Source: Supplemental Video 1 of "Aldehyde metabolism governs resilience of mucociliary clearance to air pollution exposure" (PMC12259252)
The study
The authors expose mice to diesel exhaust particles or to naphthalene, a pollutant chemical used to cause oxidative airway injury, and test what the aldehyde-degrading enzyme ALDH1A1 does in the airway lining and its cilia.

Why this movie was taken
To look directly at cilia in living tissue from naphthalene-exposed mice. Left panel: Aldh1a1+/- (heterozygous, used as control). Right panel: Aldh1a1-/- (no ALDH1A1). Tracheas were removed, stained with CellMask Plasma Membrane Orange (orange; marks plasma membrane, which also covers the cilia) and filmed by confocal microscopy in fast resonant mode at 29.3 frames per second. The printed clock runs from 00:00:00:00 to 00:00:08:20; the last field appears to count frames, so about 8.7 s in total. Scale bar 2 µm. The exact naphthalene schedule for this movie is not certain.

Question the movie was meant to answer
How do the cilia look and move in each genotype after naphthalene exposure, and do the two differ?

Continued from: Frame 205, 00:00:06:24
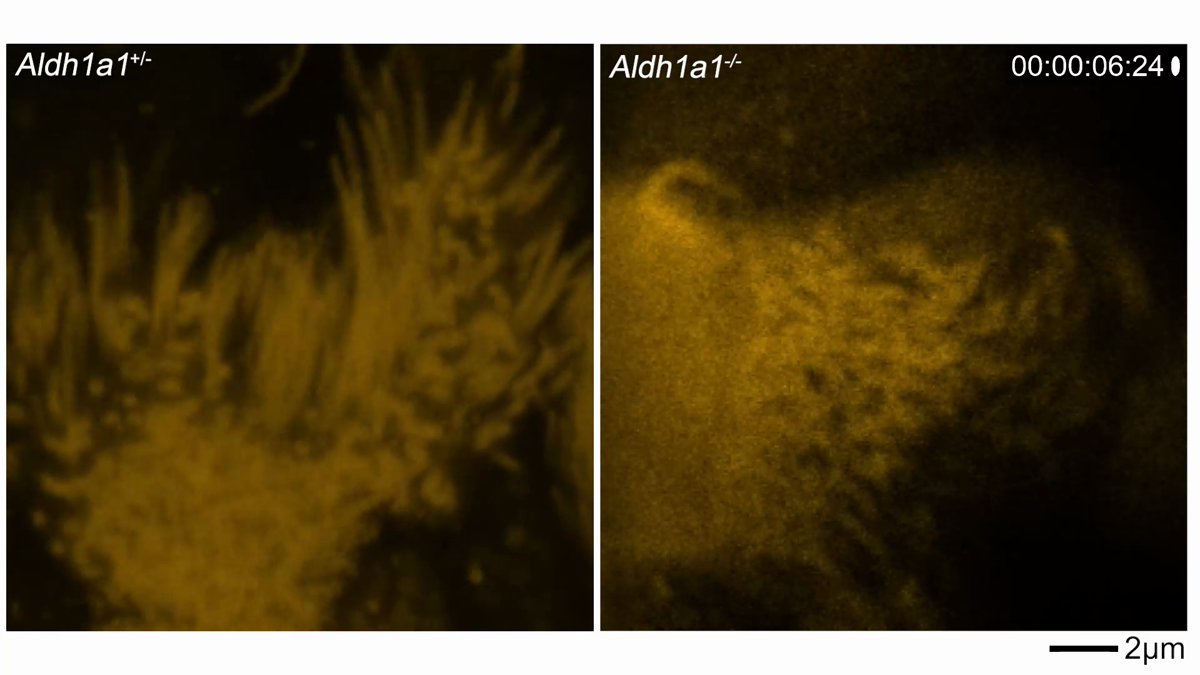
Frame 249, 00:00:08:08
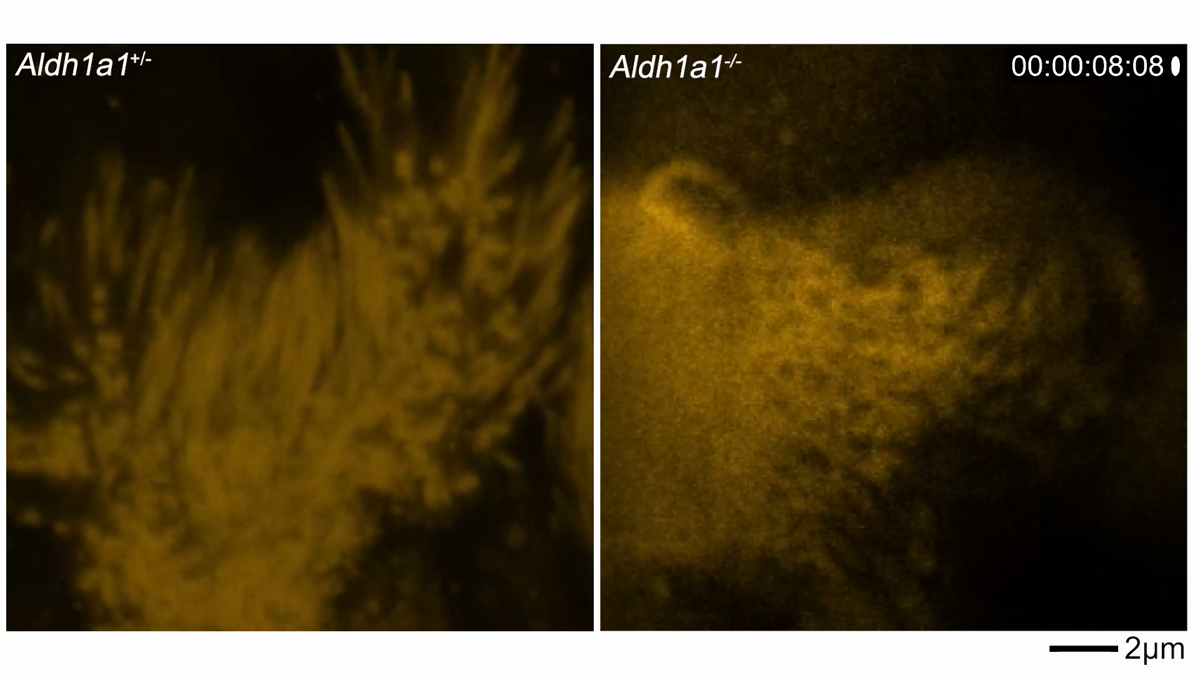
The heterozygous cells still beat at full stroke after more than eight seconds, with no loss of cilia, so motility looks well sustained after naphthalene. By clock 00:00:08:08 their central tuft forms a raked sheet of parallel shafts while the left one shows rows of crosscut profiles, so neighbours remain out of step. The loose filament is still at the outer limit of the view until about 00:00:07:01, then is lost. It may have been swept away or simply left the optical section, which weakens my suggestion that it was held there.

The knockout cell keeps its slow, repeated strokes. The prong is out at about 00:00:07:00 to 00:00:07:07 and 00:00:07:27 to 00:00:08:04, again close to 0.9 s apart. The bent process swings out between about 00:00:07:18 and 00:00:08:00, reaching towards the arc near 00:00:07:25. The hook persists unchanged, and the net's gaps partly fill in, as before. A stroke about once a second, spread over a few processes that do not move together, would probably propel mucus poorly. Viewing angle may exaggerate the contrast, and one field per genotype cannot establish how common it is.

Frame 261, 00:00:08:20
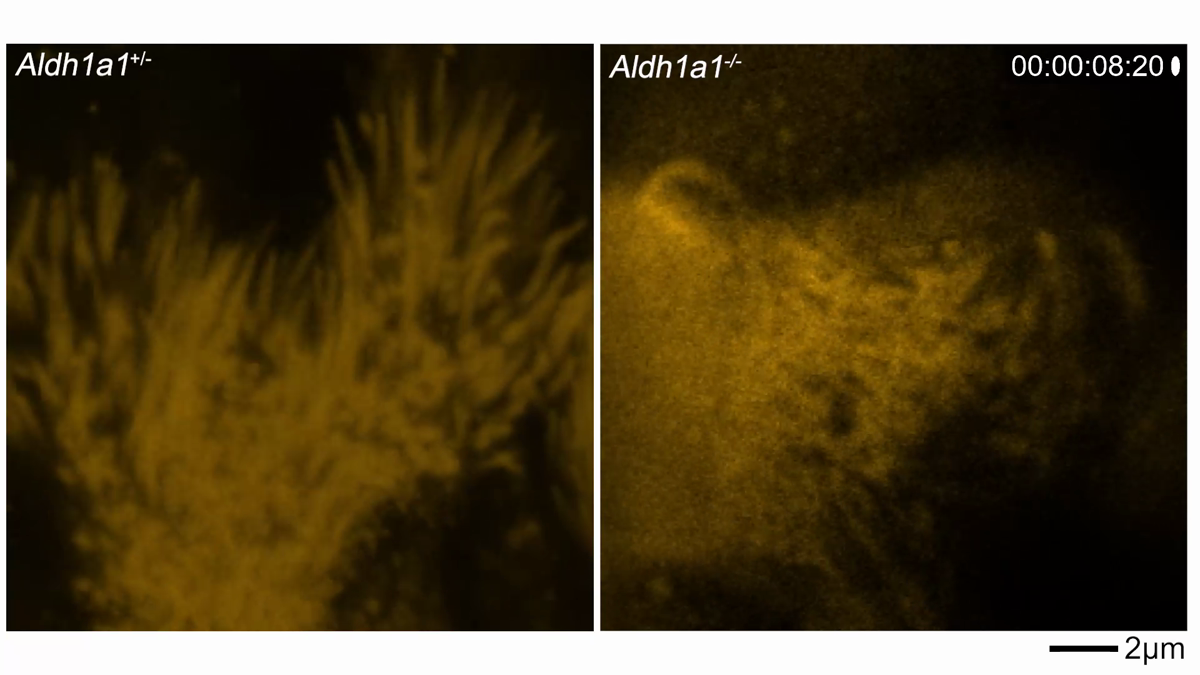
The heterozygous cells end the movie still beating with full-length cilia. Over the last 0.4 s their left tuft passes from crosscut profiles to long shafts, with brief reversals on the way, while the upper right tuft gathers into a tall, nearly parallel spray by 00:00:08:18-08:20. Through the whole movie each tuft keeps its own pace and its stroke does not shrink, so one working Aldh1a1 copy is compatible with sustained beating after naphthalene.

The knockout cell begins another slow stroke. A prong with a bright tip stands on the net's upper edge from about 00:00:08:14 to 08:18; by 08:20 a bent process stands between net and arc, and the arc sharpens. A gap in the net opens around 08:14 and persists, while the hook holds its shape. Slow, rhythmic beating of about once a second, with little coordination between processes, is now my best reading; these cilia are slowed rather than paralysed. Unquenched aldehydes may have modified axonemal proteins or ciliary membrane, and too little ATP, poor ciliogenesis or cilia loss could also contribute; this movie cannot separate them, or exclude a viewing-angle effect.

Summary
Multiciliated airway cells move mucus when dynein bends each axoneme and neighbouring cilia coordinate their strokes. The heterozygous cells beat throughout (00:00:00:00–00:00:08:20), with dense, full-length tufts and no loss of amplitude. Each tuft keeps its own apparent rate: about 5 and 4.5 Hz in the left tuft, 3.5 Hz in the centre, and 1.3 Hz in the upper right tuft, falling to about 0.8 Hz below it, with sharp borders between neighbours. Coordination is therefore local, and no single metachronal wave links the field. These rates are probably real: a fundamental beat aliased from near the frame rate would have to run at 24 Hz or more, and one near half the frame rate would leave frame-to-frame alternation that is absent. Faster imaging would still be needed to prove it.

The knockout cell showed no brush or tuft-scale sweep, but its cilia were not paralysed. A prong on the net rose and snapped back about every 0.86 s (1.2 Hz), and a bent process beside the arc swung out about once a second. The hook never moved, which also excludes drift as the source of this motion.

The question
The movie answers partly. Heterozygous cilia are dense, long and roughly parallel and beat in large, locally coordinated strokes (compare 00:00:00:00, 00:00:00:16, 00:00:01:27 and 00:00:06:24). The knockout has few recognisable cilia, and its moving structures all cycle at about 0.6–1.3 Hz, slower than most control tufts but similar to the slowest ones. What differs most clearly is therefore organisation and the lack of any faster beat. This suggests sparse, misshapen, slow and poorly coordinated cilia without ALDH1A1. However, the knockout may be viewed more face-on and is hazier, so length, density and stroke size are not strictly comparable. One field per genotype cannot give the frequency of the defect. The paper's companion bead movie (Supplemental video 2) suggests that exposure matters: beads over naphthalene-exposed knockout tissue move roughly a quarter as far per frame as over exposed wild type (Aldh1a1+/+), and even untreated knockout is nearer to the controls.

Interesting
1. Even the fastest control tuft, at about 5 Hz, is below the 18 Hz at 37 °C or 12.6 Hz at room temperature reported for mouse trachea (PMC4199259), and neighbouring tufts differ up to sixfold. Cooling alone would slow them together, so differences in ATP, pH or injury between cells are more likely. Confidence in the differing apparent rates is high, in their cause low. Filming wild-type and heterozygous tissue, with and without naphthalene, at over 200 frames per second and 37 °C would test this.

2. The knockout hook stays curled while nearby processes beat. It could be a cilium locked by aldehyde-modified axonemal proteins, or merely a membrane fold; confidence is low to moderate. Naphthalene itself is reported to flatten ciliated cells and make them disassemble their cilia (PMC9320302), so delayed recovery is an alternative to direct axonemal damage. Acetylated tubulin and 4-HNE-adduct staining, electron microscopy, and ATP reactivation of demembranated cilia would separate these.

3. A filament 4–5 µm long hovers above the control cilia from about 00:00:03:14 to 00:00:07:01, at first running into the left tuft and later drifting outward. It could be a shed cilium or mucus, implying some injury or weak local clearance even in the control; confidence is low. Axonemal and mucin staining of the fluid, plus bead tracking, would distinguish them.

